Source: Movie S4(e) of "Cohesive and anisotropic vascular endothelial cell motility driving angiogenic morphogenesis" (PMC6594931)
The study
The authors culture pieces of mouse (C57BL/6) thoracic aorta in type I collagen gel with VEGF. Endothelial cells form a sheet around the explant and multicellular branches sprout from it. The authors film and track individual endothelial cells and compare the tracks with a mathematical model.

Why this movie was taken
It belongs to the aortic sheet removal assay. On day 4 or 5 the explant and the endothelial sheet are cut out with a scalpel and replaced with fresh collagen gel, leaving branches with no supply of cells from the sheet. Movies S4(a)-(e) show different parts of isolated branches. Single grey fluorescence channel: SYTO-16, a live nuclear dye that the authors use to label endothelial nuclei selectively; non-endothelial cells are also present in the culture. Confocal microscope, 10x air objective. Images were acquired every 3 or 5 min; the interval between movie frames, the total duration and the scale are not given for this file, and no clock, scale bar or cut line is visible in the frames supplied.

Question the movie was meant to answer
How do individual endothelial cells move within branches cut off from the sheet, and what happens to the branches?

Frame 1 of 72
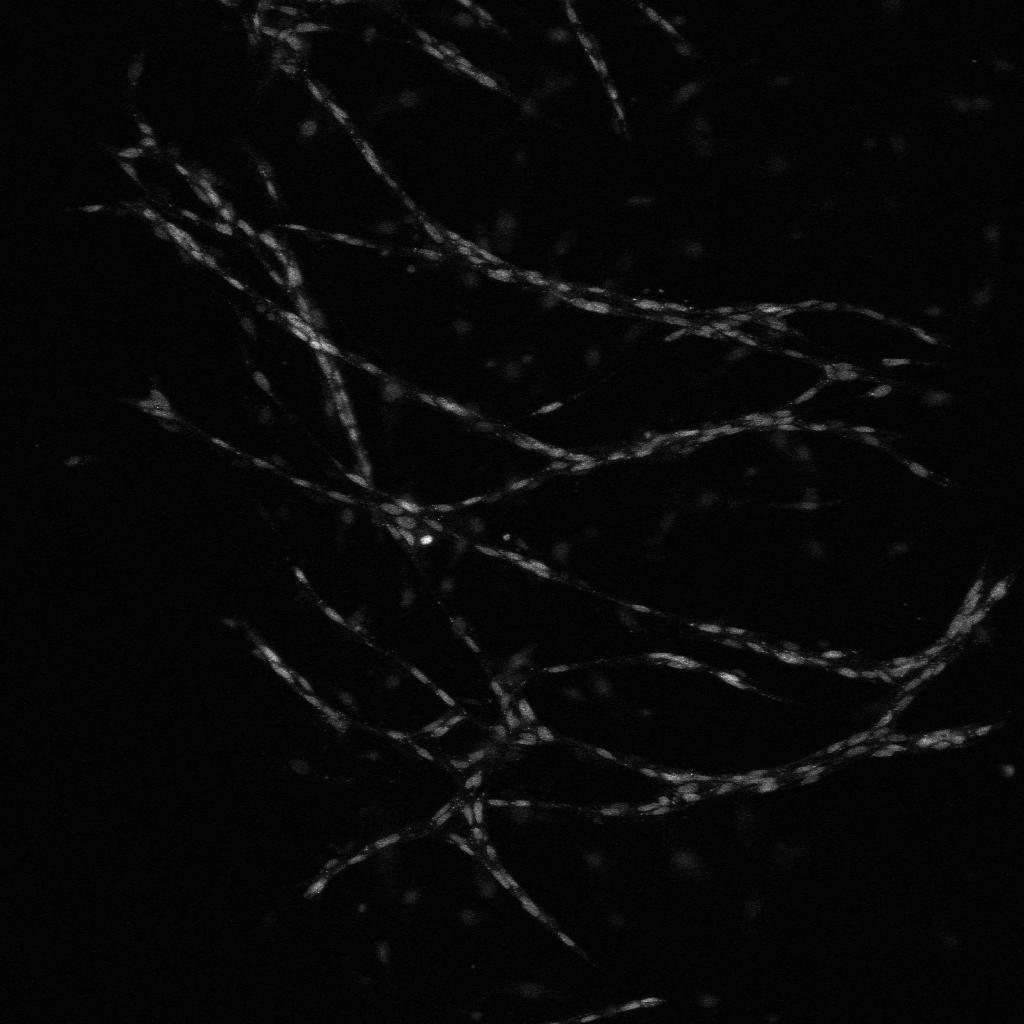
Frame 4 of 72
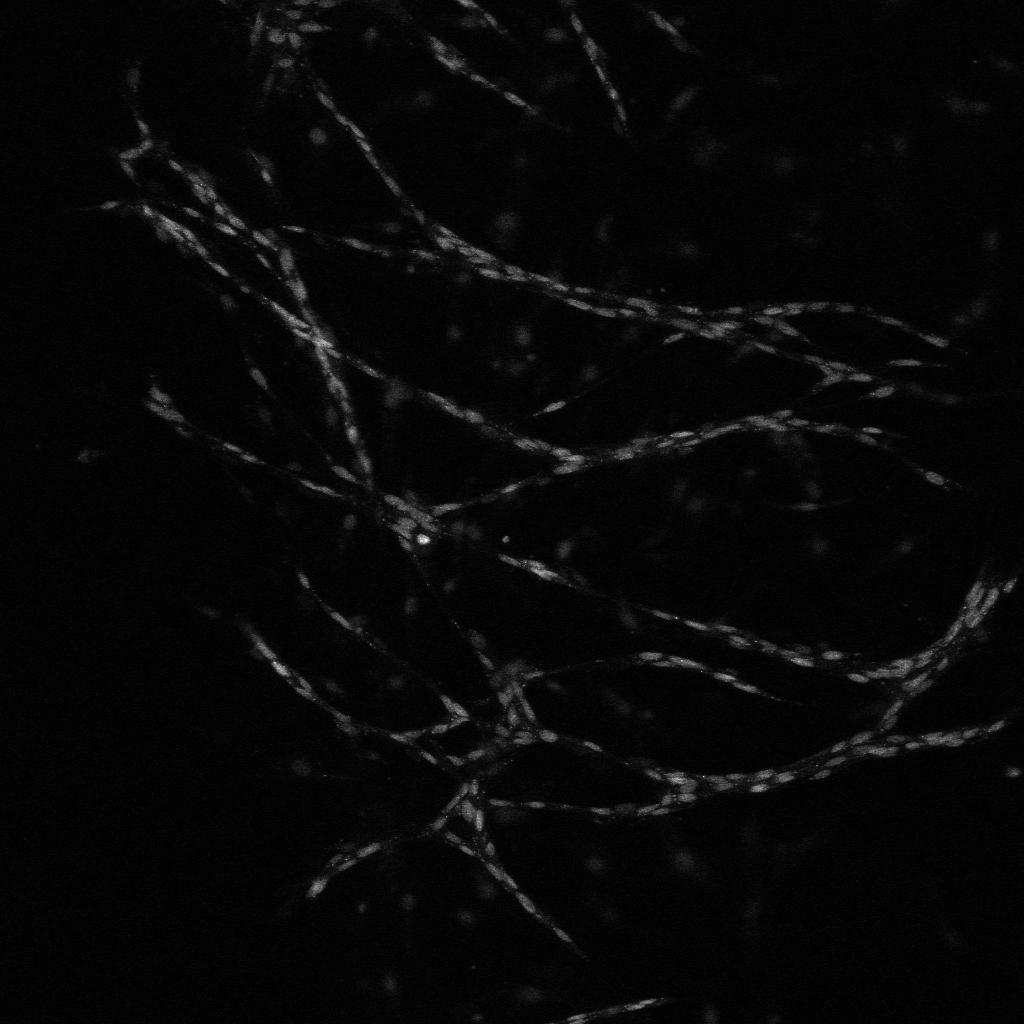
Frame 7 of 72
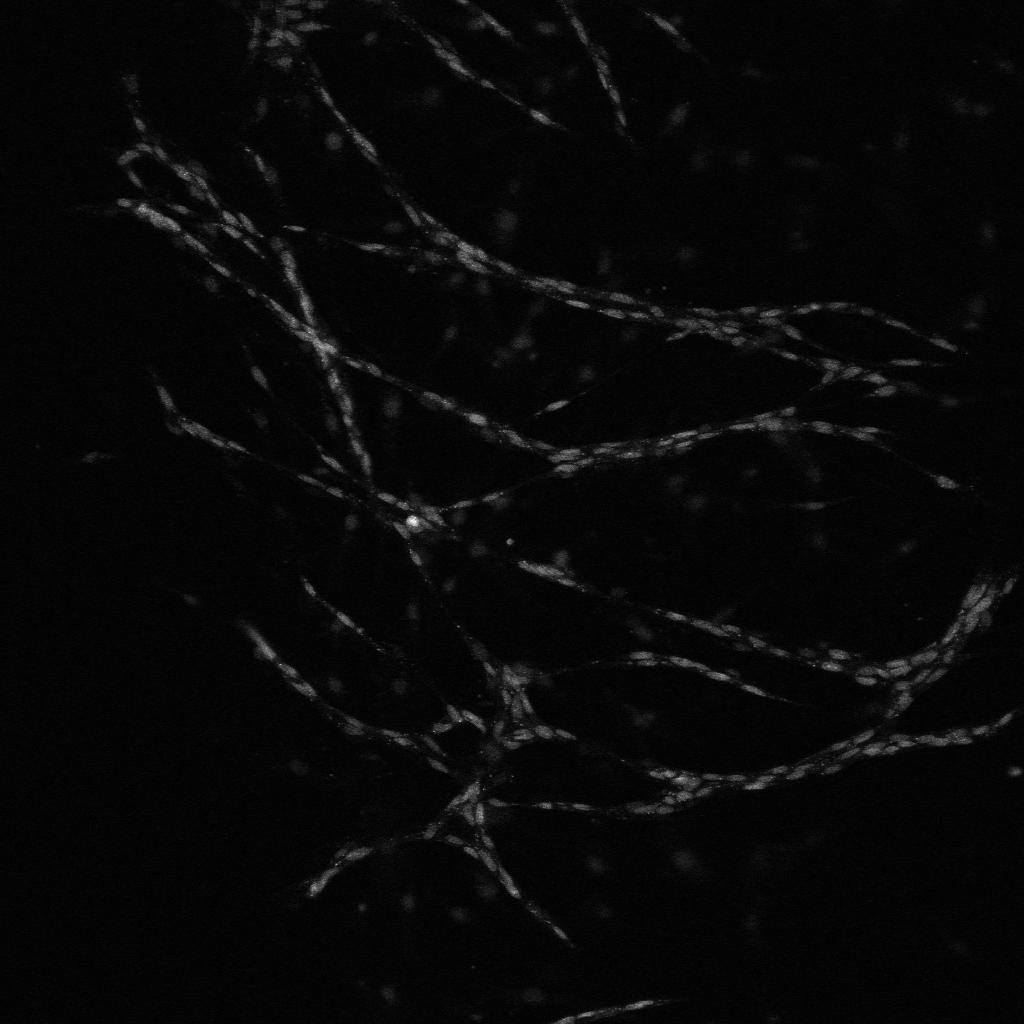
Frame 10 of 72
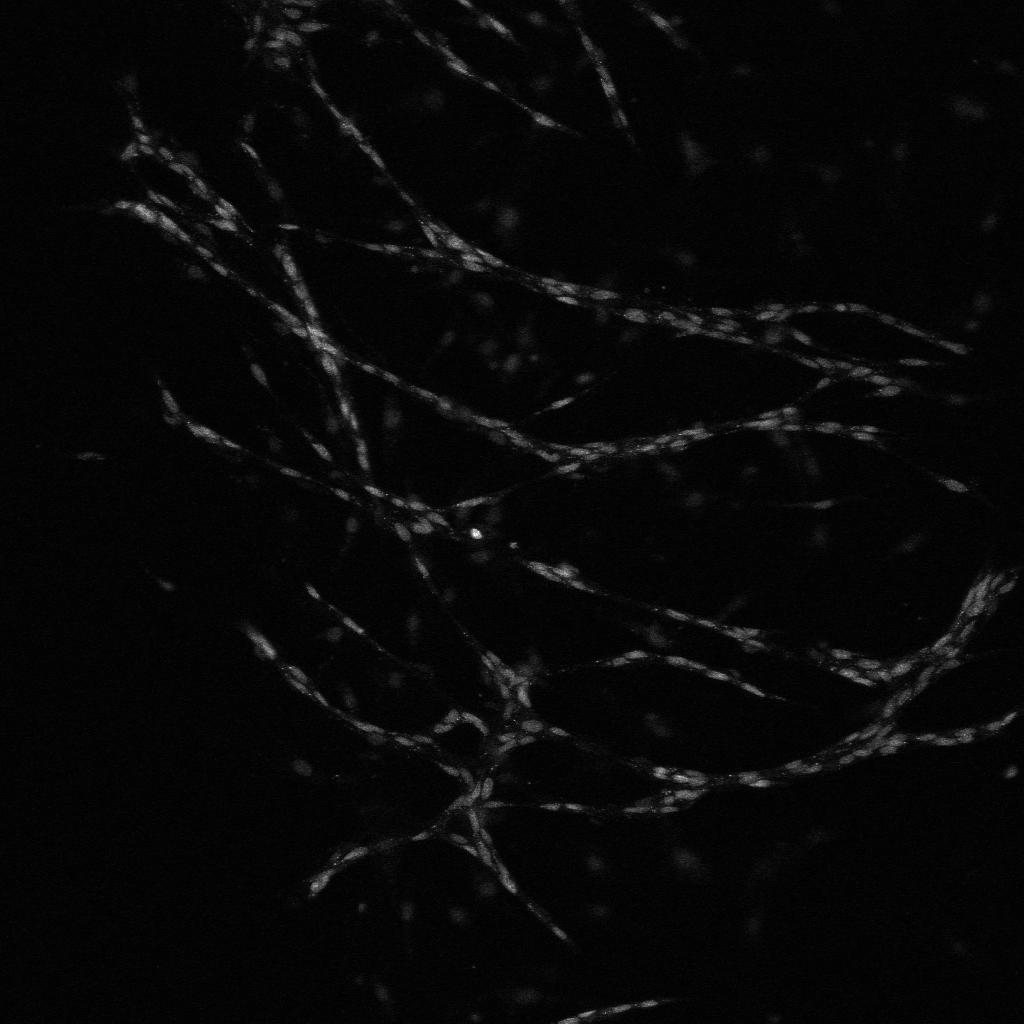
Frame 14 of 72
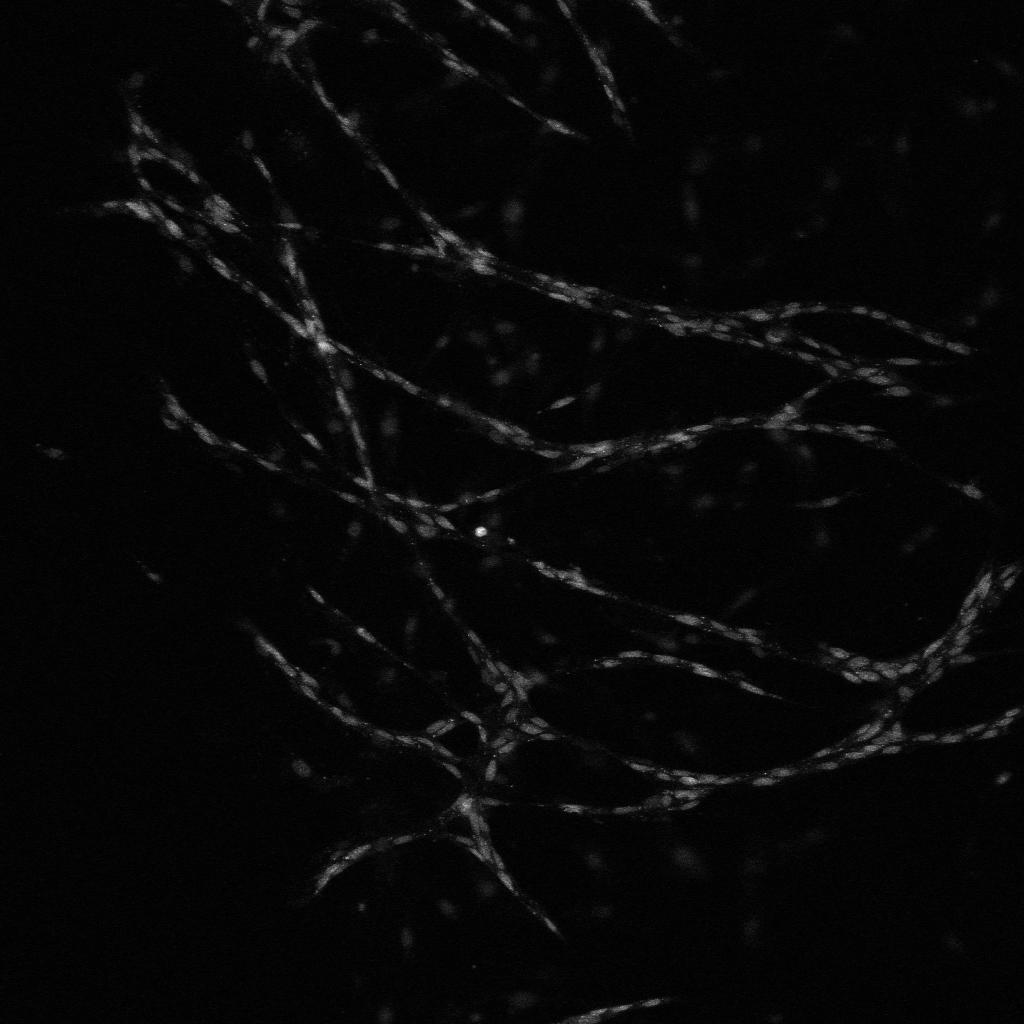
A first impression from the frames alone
Two opposed branch ends in the isolated network are bridged by a faint strand first and by nuclei later. Frames show two separate ends in frame 1, a faint curved strand between them by about frames 31-35, a row of nuclei round the bend by about frames 47-54, and the link still present at 72. A process bridging before nuclei enter is known from vessel anastomosis in general. The less expected part is that it completes without sheet supply, while the upper arm behind it opens a gap. Inference: a cytoplasmic bridge or aligned collagen track forms first and nuclei then follow it, drawing on the arm's own cells. Overlap in depth is not excluded.

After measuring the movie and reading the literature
Cut-off vessel branches join strand first, nuclei later
In one joining event filmed in a blood-vessel network cut off from its source tissue, two branch ends were linked first by thin processes without nuclei, and nuclei from both sides moved onto the link later.

The missing tests come first. There is no z-stack, no membrane or lumen label, no collagen image and no uncut control among the movies opened. What follows rests on one joining event.

The event itself is real. At the start the upper arm and the thick lower branch each hold out a thin process, and the gap between them equals background. A connectivity score does not exceed its null windows through frame 12. It is marginally above them at 13-18, level at 19-20, marginally above again at 21-31 and clearly above from 32. An early touch and release is possible but close to noise. The strand without nuclei at about 31-35 is secure, as the first reader said.

The nuclei then arrive from both sides. The arm's lead nucleus stalls near the contact and turns back from about frame 33. The first nucleus on the strand comes from the thick branch by frame 50, and a nucleus from the arm follows at 48-52. So the suggestion that the arm supplied the cells is wrong for the first entrant and right for the next. Between 51 and 60 the score falls although the bend is well filled: the arm behind has thinned without parting, which partly bears out the reported gap.

Ordinary anastomosis fits best. That the strand is cytoplasm is inferred; junctions, collagen guidance and the role of sheet loss are untested. Sharp nuclei moving round the bend make overlap in depth unlikely but do not exclude it.

The sister movies do not give a clean repeat: 0 of 4, two of them seen only at four frames. In S4(b) a link fluctuates in thickness without reaching background; a nucleus leaves the trunk along it and a later one moves towards the trunk, which speaks against a rule that rich branches fill poor ones. Another S4(b) join is out of focus and led by nuclei. In S4(d) an arc empties and looks broken, but its score stays above background.

The source paper describes to-and-fro movement in a straight isolated branch. I found no report of joining in the text read or in Figs 1 and 4. The images of Fig S3 show this assay and were not opened; only its legend was read. The nearest published work opened shows sprouts anastomosing live in vitro and filopodia interconnecting before capillaries join. What is left is a known process in a new setting, seen once. Counting first entrants over many joins, cut and uncut, with a membrane label would be the useful next test.

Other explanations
(1) Overlap of branches at different depths (about 5%): for it, no z-stack; against it, the side-on contact becomes one smooth bend and nuclei move along it in focus. (2) Strand already present but too faint or out of focus at frame 1 (about 4%): for it, scores at 13-31 sit barely above null, so the detection limit is close; against it, frames 1-12 equal background and the process ends visibly advance. (3) Aligned collagen laid first and guiding cells (about 6% as sole cause): cannot be seen with a nuclear dye, so not excluded beneath the labelled strand; the strand itself carries the dye. (4) Drift, brightness or splicing artefact (<2%): frame statistics argue against it.

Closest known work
Nearest opened: PMC4673462 (passages), live imaging in vitro of endothelial sprouts that meet and anastomose into junctions; differs in using HUVEC with fibroblasts on scaffolds, and strand-versus-nucleus order was not given in the passages read. PMC6557217 (passages): filopodia of approaching capillaries interconnect before anastomosis; same order, fixed tissue. PMC4401640 (passages): regression as anastomosis in reverse, like the emptying S4(d) link. PMC6045577 (passages): sprout fusion and pruning live in mouse cornea. PMC12702683 (search abstract only): tip protrusions extend and retract before directed connection. Left as new: only the setting, one join in aortic branches after sheet removal with the order of nuclear entry recorded.

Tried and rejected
Touch-release-touch: dropped from the headline, as scores at 13-18 exceed null by only 0.1-0.5 grey levels. Rich-to-poor filling rule: S4(b) frames 47-60 go against it. S4(b) break and rejoin: score falls to 3.9-4.5 but never to null (3.1-3.6), and its lowest value, 3.9 at frame 58, comes after the supposed rejoining at 47, so only fluctuating thickness is claimed. S4(d) break: looks broken by eye at 62-72, but the score stays above null (5.1-6.4 v 4.1-5.1), perhaps through a blurred neighbour. S4(b) tip-to-branch join at about 25-30 is out of focus and led by nuclei rather than a bare strand, so it does not support strand-first order. Automatic tracking is unreliable at overlaps (42-43, 52-54). Micrometre speeds not given: no clock or scale.

